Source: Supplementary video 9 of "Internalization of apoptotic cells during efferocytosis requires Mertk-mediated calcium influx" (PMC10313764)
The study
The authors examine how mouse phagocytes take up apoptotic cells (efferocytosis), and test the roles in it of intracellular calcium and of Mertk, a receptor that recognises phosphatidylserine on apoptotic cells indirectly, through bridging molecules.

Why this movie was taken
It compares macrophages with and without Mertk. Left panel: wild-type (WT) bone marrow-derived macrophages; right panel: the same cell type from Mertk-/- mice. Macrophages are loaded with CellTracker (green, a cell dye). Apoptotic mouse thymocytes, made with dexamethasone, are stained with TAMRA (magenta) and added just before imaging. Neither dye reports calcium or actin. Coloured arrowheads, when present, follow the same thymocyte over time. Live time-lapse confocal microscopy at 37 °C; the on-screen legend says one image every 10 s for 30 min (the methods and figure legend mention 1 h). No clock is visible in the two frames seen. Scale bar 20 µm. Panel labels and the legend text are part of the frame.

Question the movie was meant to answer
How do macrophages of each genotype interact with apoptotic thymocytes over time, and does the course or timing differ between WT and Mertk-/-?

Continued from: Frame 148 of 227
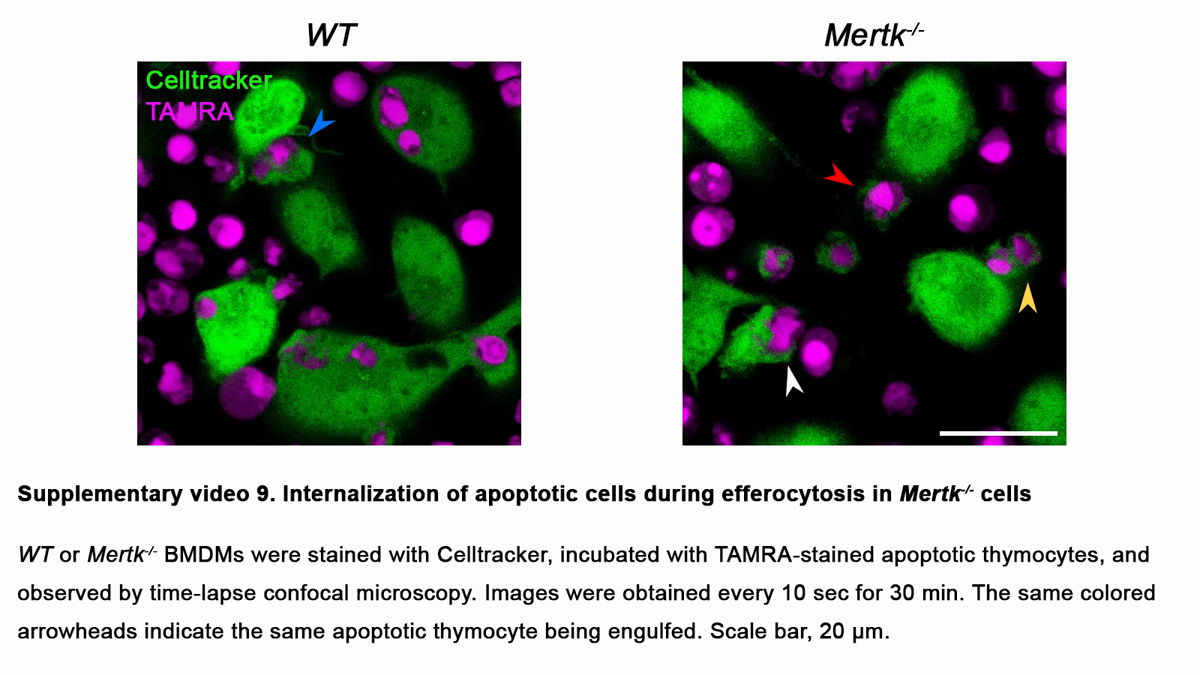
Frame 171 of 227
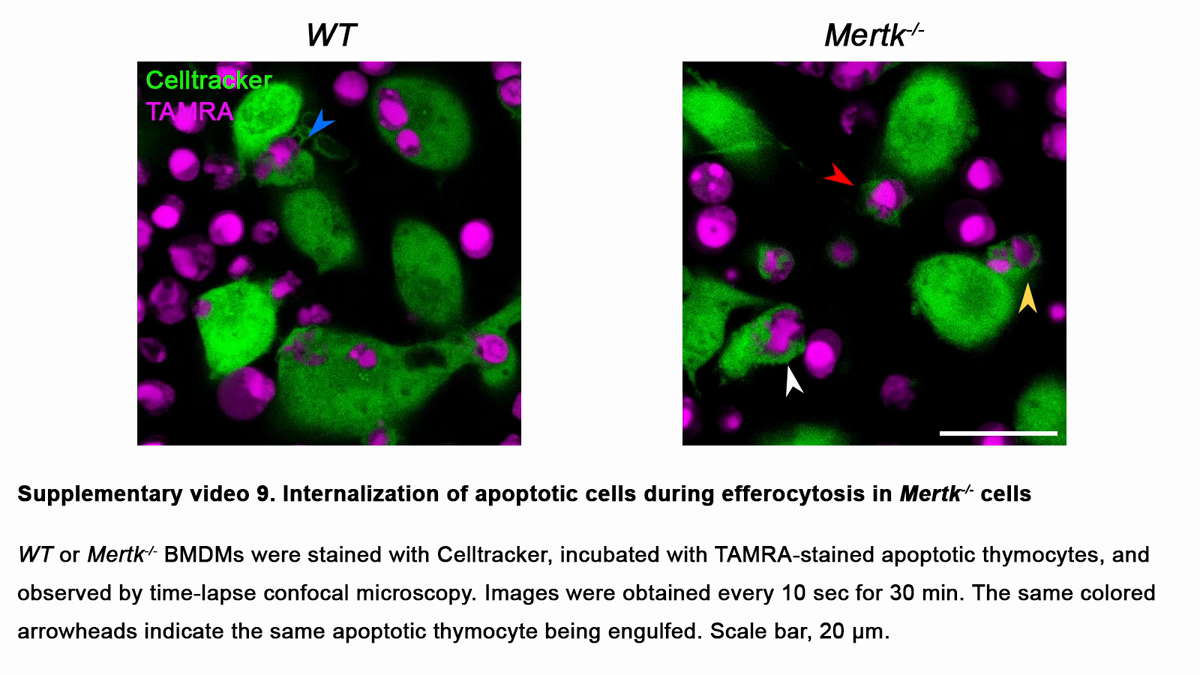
Mertk-/- macrophages are carrying their slow cups further. The central cell draws CellTracker-filled cytoplasm around and between its two long-held corpses, and the rim now joins the cell body along a broad base. The small white-marked cell extends arms along both sides of its corpse, leaving a gap only on the outer side. Around the red-marked corpse, the patches merge into a ragged border over most of the rim. Receptors other than Mertk probably support this growth, though no cup is clearly closed. The ruffled sheet around the nearby isolated thymocyte thins to a faint ring as that thymocyte's profile shrinks; the sheet may have withdrawn or moved out of focus, so lasting uptake there is unproven.

WT macrophages mostly retain their cargo, without obvious digestion. At the blue-marked corpse, the thin processes open into broad loops, so they are better read as edges of membrane ruffles than as the filopodia or retraction fibres I proposed. The lower lobe holds its place and the exposed part of the corpse hardly changes, so this cup has stalled in this plane. The ruffling cell's corpse dims at its very margin, leaving its closure less certain.

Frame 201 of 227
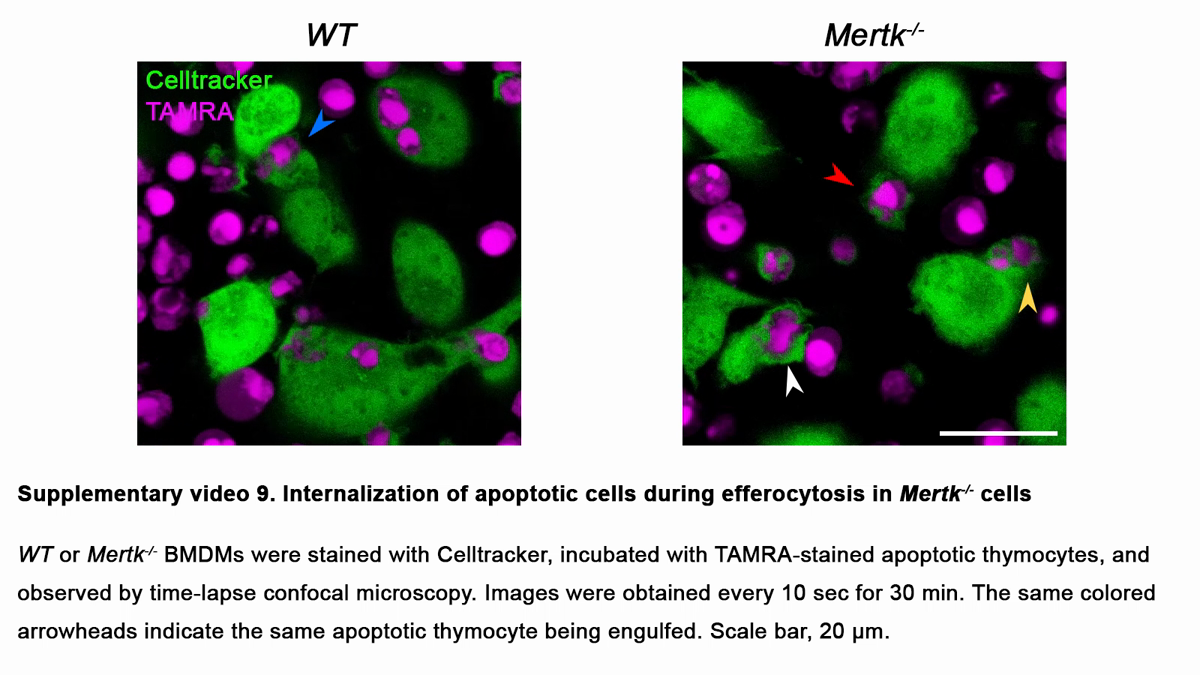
WT macrophages are mainly holding cargo while their membrane activity moves to new targets. Around the blue-marked corpse, the broad ruffles retract early in the interval, and a new fold then grows on the opposite side, beside a neighbouring thymocyte. The marked corpse stays wedged between the two macrophage lobes, so its cup has not clearly closed. In the spread macrophage, the two-lobed TAMRA body becomes slightly rounder, while the fragmented cargo at the far end holds nearly steady. A faint TAMRA patch also appears in the cytoplasm just inward of its long-enclosed marked corpse. This could be material separating from that corpse within the phagosome, as in early processing, but another fragment entering the focal plane fits as well. The upper cell retains both corpses.

Mertk-/- macrophages bring wrapping close to completion in this plane. The white-marked cell folds ruffled cytoplasm across the outer side of its corpse, so CellTracker borders nearly all of it, and the central cell maintains the rim around its pair. The macrophage above the red-marked corpse now reaches that corpse's border, making a real macrophage process more likely there than an adherent fragment. Cup growth therefore continues without Mertk, but sealing is still not shown.

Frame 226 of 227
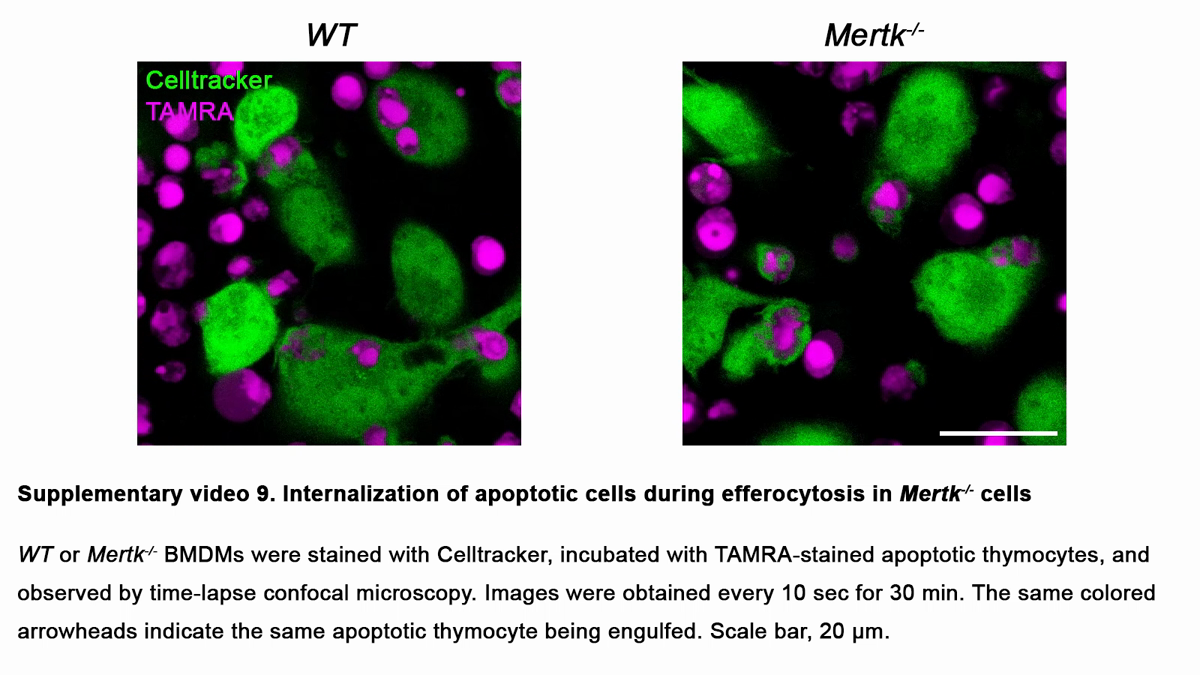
Mertk-/- macrophages are consolidating their delayed cups. The white-marked cell draws its ragged folds into a smoother, continuous-looking rim around its corpse. The macrophage above the red-marked corpse broadens its contact until its cytoplasm joins the corpse's border, and the central cell pulls its pair closer into its outline. Other receptors probably sustain this growth, although sealing is unproven.

WT macrophages mainly retain their earlier cargo. The blue-marked corpse stays wedged between lobes, while the new fold thickens and curves around the neighbouring thymocyte. In the spread cell, the fragmented far-end cargo is steady, and the TAMRA patch inward of the marked corpse grows brighter. That could be corpse material spreading away from the main body, but without a lysosome or pH marker it does not show digestion.

Across the movie, contact survives without Mertk, but wrapping takes longer: two WT cups were nearly complete by about frame 61, whereas the marked Mertk-/- corpses gained rims around most of their circumference only between about frames 147 and 183. This fits Mertk speeding engulfment after binding, though the sample is small, one isolated Mertk-/- thymocyte was ringed by about frame 100–127, and one WT cup stalled.

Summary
Apoptotic thymocytes expose phosphatidylserine. From other work, bridging molecules link it to Mertk, which promotes Rac- and actin-driven cup growth. Macrophages of both genotypes contacted thymocytes from the start. The WT spread macrophage began curving around its marked corpse by frame 34 and bordered it on all sides by frame 61. The ruffling WT macrophage surrounded most of a corpse by frames 48–61. A third WT cell spread lobes over two thymocytes from about frame 41–48 and held both inside its outline by frame 100. The spread cell took in further cargo by frame 127, so one capture did not block the next. One WT cup, at the blue arrowhead, stalled between two lobes.

Mertk-/- macrophages kept ruffling and holding corpses in partial cups. CellTracker covered 90% of the rim of the three marked corpses only at about frames 147 (yellow), 163 (red) and 183 (white), against frame 58 for the marked corpse of the WT spread cell. Other receptors probably sustain this growth. No clear digestion appeared.

The file repeats every third image, so 227 frames hold 151 distinct images. At 10 s per image the movie lasts about 25 min, and frames 34, 61, 148 and 226 are about 4, 7, 16 and 25 min, near the legend's 30 min.

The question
Both genotypes bind apoptotic thymocytes, but the course after binding differs. The WT marked cup went from first contact to a near-complete rim in about 6 min, and the third WT cell took about 6 min from overlap to enclosure. The Mertk-/- marked corpses reached a comparable rim only 16–20 min into the movie. Their cups were not frozen: the yellow one advanced from about frame 61, the red one from about frame 100 and the white one from about frame 110–127. This supports Mertk speeding engulfment after capture, without being strictly required for binding or cup growth. In glucocorticoid-treated macrophages of the same type, Mertk was also needed for Gas6-dependent tethering (PMC4669813); the contacts here show only that some binding survives.

The movie answers the question partly. Frames 61, 127 and 201 show the difference best. Few cells, uneven contact times, a single optical section and no marker of sealing leave rates and complete internalization unproven; the thin red-marked rim is the least certain.

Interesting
1. The Mertk-/- delay lies largely in starting the cup. The white- and red-marked corpses spent 8–9 min going from about 30% to 50% rim coverage, while 50% to 90% took 4–7 min in all three marked corpses, against about 4 min in the WT cup. Mertk may mainly turn a contact into an advancing cup. Confidence is low to moderate, with one WT cup measured. Test: many timed contacts with membrane and actin reporters in z-stacks, plus integrin blockade.

2. CellTracker crescents grew on two Mertk-/- thymocytes lying apart from macrophage bodies. One became a complete ruffled ring by frame 127 and thinned to a faint ring by frame 171; the other gained a rim over most of its edge by frames 201–226. Most free thymocytes in both panels showed none. Growth and folding favour thin, out-of-plane macrophage sheets over dye transfer, so uptake without Mertk may be undercounted in one section. Test: volumetric imaging with a genetically encoded membrane label.

3. Two WT corpses changed after apparent enclosure. The ruffling cell's corpse was small and dim by frame 148 and marginal by frame 226, through release, loss of focus or breakdown. Near the spread cell's marked corpse, a faint TAMRA patch appeared by frame 201 and brightened, perhaps corpse material separating inside the cell or a fragment entering focus. Confidence in any single cause is low. Test: z-stacks with an outside-only label and a pH-sensitive corpse dye.

